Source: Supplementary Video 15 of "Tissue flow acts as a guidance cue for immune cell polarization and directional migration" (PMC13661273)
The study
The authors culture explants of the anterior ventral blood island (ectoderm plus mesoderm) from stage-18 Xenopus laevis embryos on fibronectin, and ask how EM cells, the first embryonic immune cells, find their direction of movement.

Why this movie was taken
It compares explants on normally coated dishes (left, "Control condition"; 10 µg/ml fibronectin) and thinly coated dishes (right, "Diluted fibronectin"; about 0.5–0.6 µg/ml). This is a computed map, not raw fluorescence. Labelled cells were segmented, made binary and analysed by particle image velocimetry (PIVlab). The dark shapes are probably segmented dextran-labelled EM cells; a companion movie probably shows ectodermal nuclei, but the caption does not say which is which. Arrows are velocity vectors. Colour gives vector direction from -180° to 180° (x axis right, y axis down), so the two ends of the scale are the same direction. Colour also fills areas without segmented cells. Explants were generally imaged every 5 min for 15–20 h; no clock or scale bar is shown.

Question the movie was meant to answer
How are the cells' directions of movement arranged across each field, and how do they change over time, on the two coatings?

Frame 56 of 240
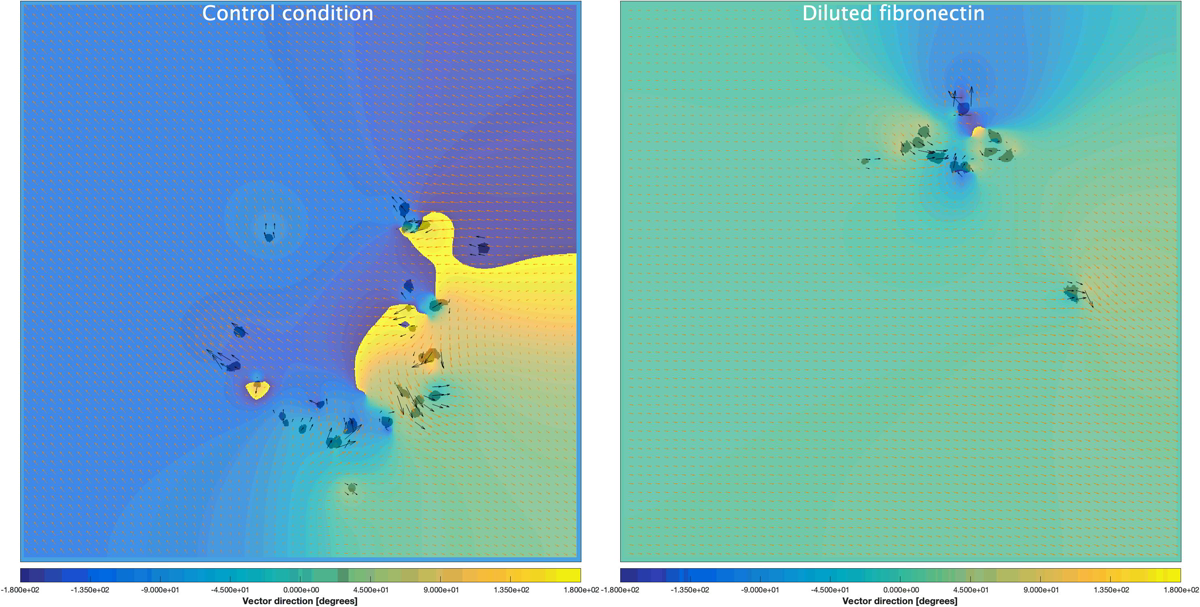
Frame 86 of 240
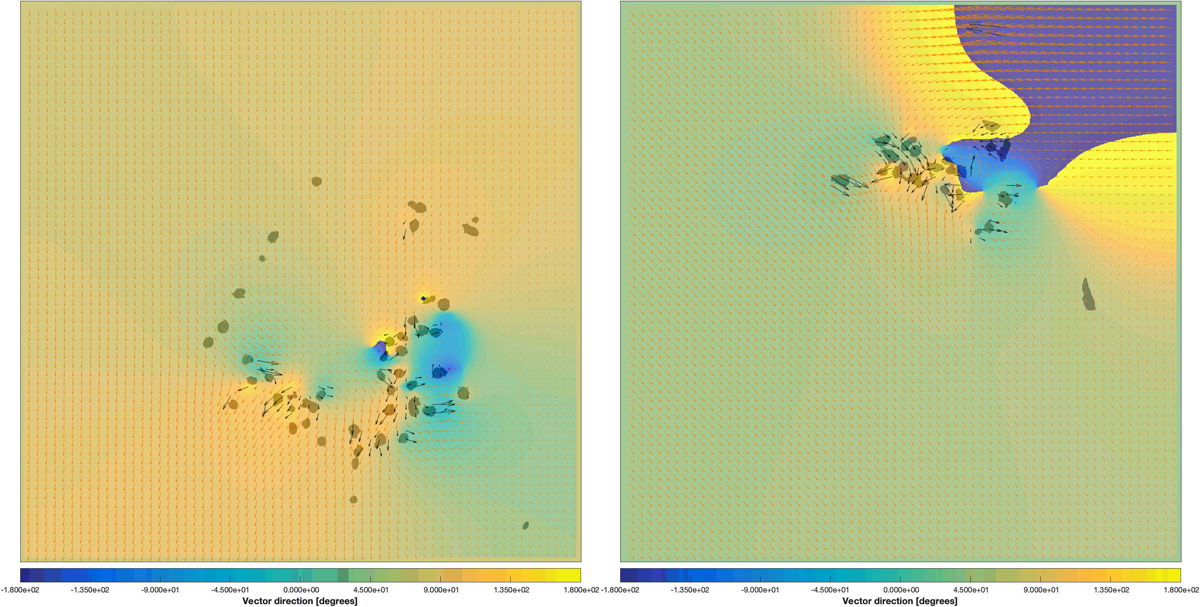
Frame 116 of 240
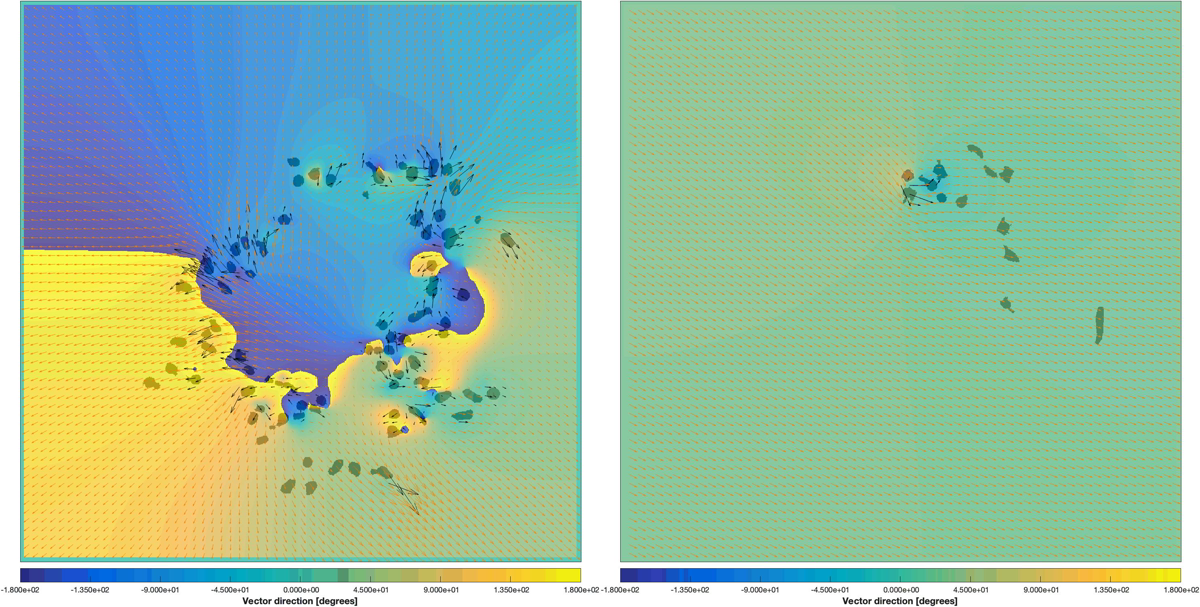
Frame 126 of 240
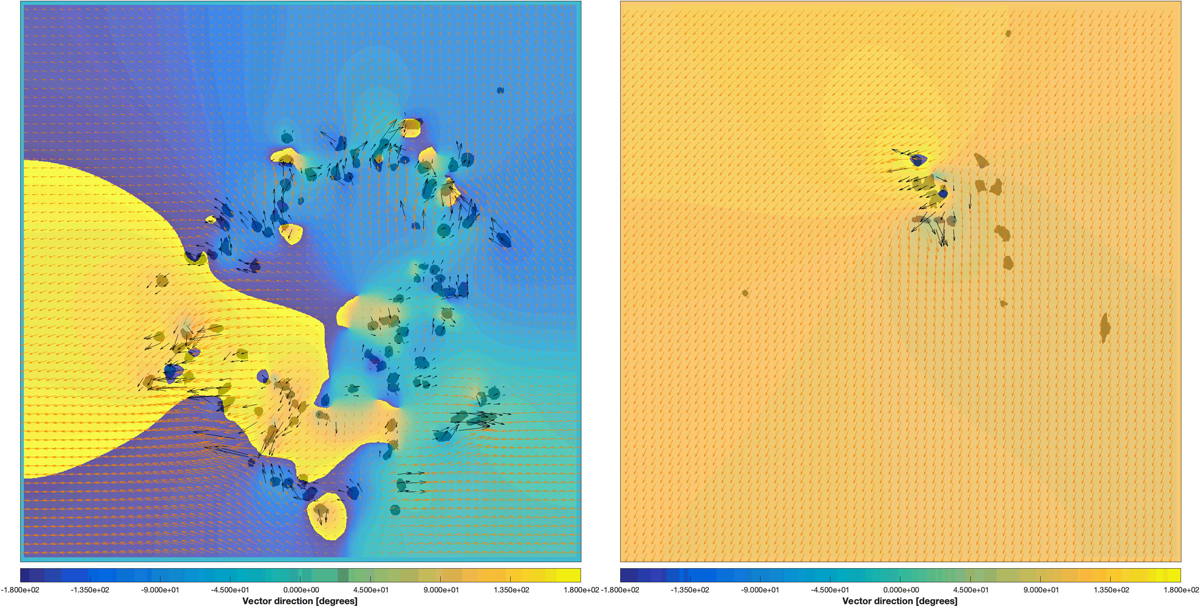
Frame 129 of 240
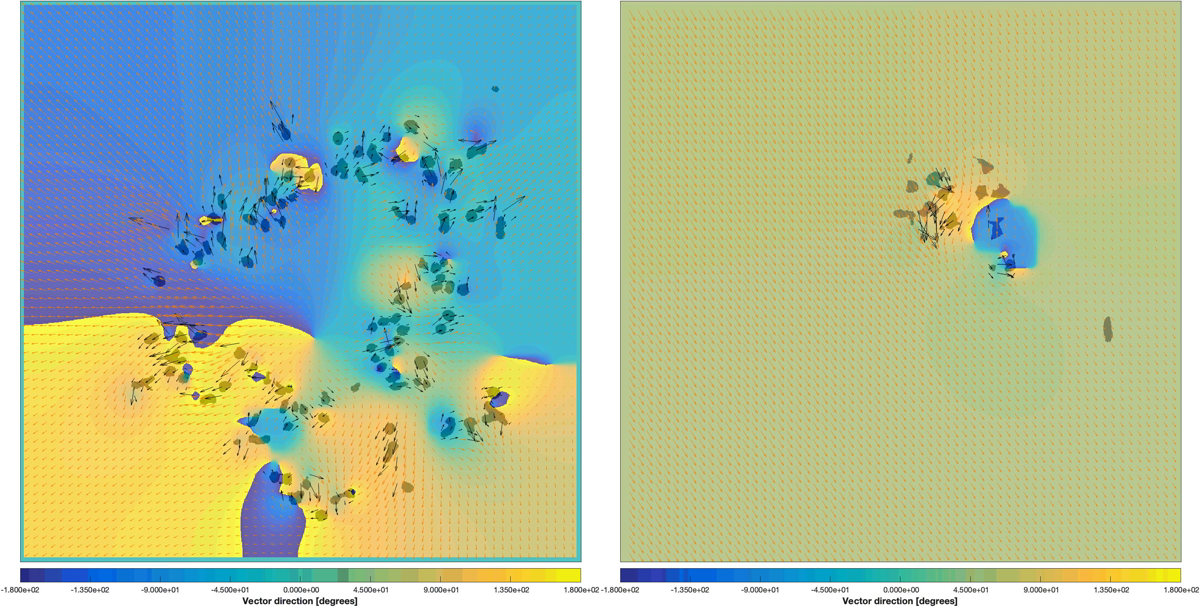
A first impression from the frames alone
EM radial order lags ectodermal spreading by hours, then outpaces the sheet. According to the notes, the control ectoderm spreads radially from the first frame, yet EM headings are unordered until about frame 90 and consistently radial only from about 105-116. They then move outward about three times faster than neighbouring nuclei. Simple carriage explains neither the lag nor the speed. Inference: EM cells may need to become competent to read a tissue cue (a change in adhesion or polarity), escape the mesoderm first, or wait until the sheet crosses a threshold in strain or matrix deposition. Small early cell numbers could also hide weak order.

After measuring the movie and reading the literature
Early immune cells only match the spreading tissue
In all six frog explants measured, the labelled immune cells seen in most of the first hours moved outward no faster on average than the spreading skin sheet around them, and only later, about 8 to 15 hours in, did the cells as a group outpace it, but it is not settled whether the same cells changed or new cells replaced them.

The decisive test is mixed: individual cells followed through the change speed up significantly in only 2 of 6 explants. What stands is a population result.

The first reader saw an ectoderm that spreads radially at once, myeloid headings unordered until about frame 90, and cells that then outrun nearby nuclei. I re-segmented both maps, which overlay as one explant, and compared each cell with its local sheet.

The sheet is radial from the start. The early cells are not unordered: from frame 46 they drift outward, at the speed of the sheet. Excess outward speed is 0.04 px/frame in frames 16-59 (30 tracks) and 0.09 in 60-89 (54), both intervals including zero, then 0.34 (65 tracks), 0.69 (91) and 0.81 (179) by 121-150, when cells move outward 2.6-3 times faster than the sheet. So net carriage accounts for the early outward drift, but not for the later speed. Reducing late frames to early cell numbers does not remove the excess. The cells were not inert: early relative speed was comparable to that at onset, but undirected. The step is missing in the east quadrant until after frame 151.

Five control explants in three raw movies go the same way, from -0.14-0.10 to 0.29-0.65 um/min, with some early bins departing from zero in either direction. All six explants had earlier flow at least as fast as at onset without clear excess, so a simple speed threshold is not favoured, although flow did rise around onset in three. Position, crowding and time since detection do not explain the step here.

Two causes remain close. Cells in the sheet may mature into outward migrants (about 45%), or early labelled objects may be precursors or stuck cells, replaced by later migrants (about 40%). Residents match newcomers in this movie, but are slower in the other five. A strict stage clock also fails: stage 14-15 switches at 14.6 h and stage 19 at 8.3 h, but stage 21 has no clear onset. Neither competence, adhesion, polarity nor strain was tested, and perturbed panels were not measured.

The paper reports later emergence from younger explants and a 5-min directional delay, and models cell speed from flow alone; its peer review leaves dragging open. Its figures were not available. Timed onset of myeloid colonisation is known. What is left as new is the comparison with the sheet over time, a modest limit on the flow-guidance model.

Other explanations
(a) Population turnover, about 40%: early labelled objects are mesoderm, precursors or edge-stuck cells, and true EM migrants emerge later. For: no significant within-track change in 4 of 6 explants, residents slower than newcomers in 5 of 6, edge-stuck early cells in Video 13. Against: this movie and stage 19 show within-track change.
(b) Outward spread from a central source by newly motile cells, without reading flow: not excluded; may add to either explanation. Against as sole cause: relative speed was already 1.18 px/frame in 46-60 without outward bias (26 tracks).
(c) Small-number detectability: rejected in this movie.
(d) Instantaneous flow threshold: not favoured. Accumulated strain, matrix or local thinning of the sheet: untested.
(e) Crowding or contact repulsion: not favoured (isolated cells change), but the densest cells (7+ neighbours) rise only after 121, and the hidden mesoderm source cannot be counted.
(f) Map or tracking artefact: unlikely for the population step (centroids, not colours; same direction in five raw-movie explants), but broken tracks weaken age and within-cell tests.

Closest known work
Nearest: PMC13661273, the source (opened, passages). Same: explants, later emergence from younger stages, EM faster than ectoderm, flow guidance. Left as new: before the rise, cells in the sheet average no outward gain over it, even when flow is at its fastest; the model has no time or maturity term.
PMC13607135 (opened, passages): places onset of primitive myeloid colonisation at stages 19-20. Same: developmental start of dispersal. Differs: in situ counts, no sheet motion.
PMC3863427 (not opened, abstract opening only): ecdysone activates fly hemocyte motility; a timed switch without tissue flow.
PMC4398973 (not opened, abstract opening only): hemocyte dispersal by contact inhibition, a rival mechanism.

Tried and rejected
Small numbers as the cause (downsampling); distance from mesoderm or track age as the driver; local EM density; instantaneous flow threshold. Tests the claim needs that were not or cannot be run: a marker of EM identity in early cells; young and old cells under matched sheets (new experiment); diluted-fibronectin and FAK panels (not quantified); accumulated strain or matrix. Failed: counting measured (black) PIV arrows at cells (detector missed visible arrows; fractions and arrow-split cosines not used). Track age is a lower bound because tracks break. Hours and um for this movie assume 5 min per frame and the field size of the other movies.

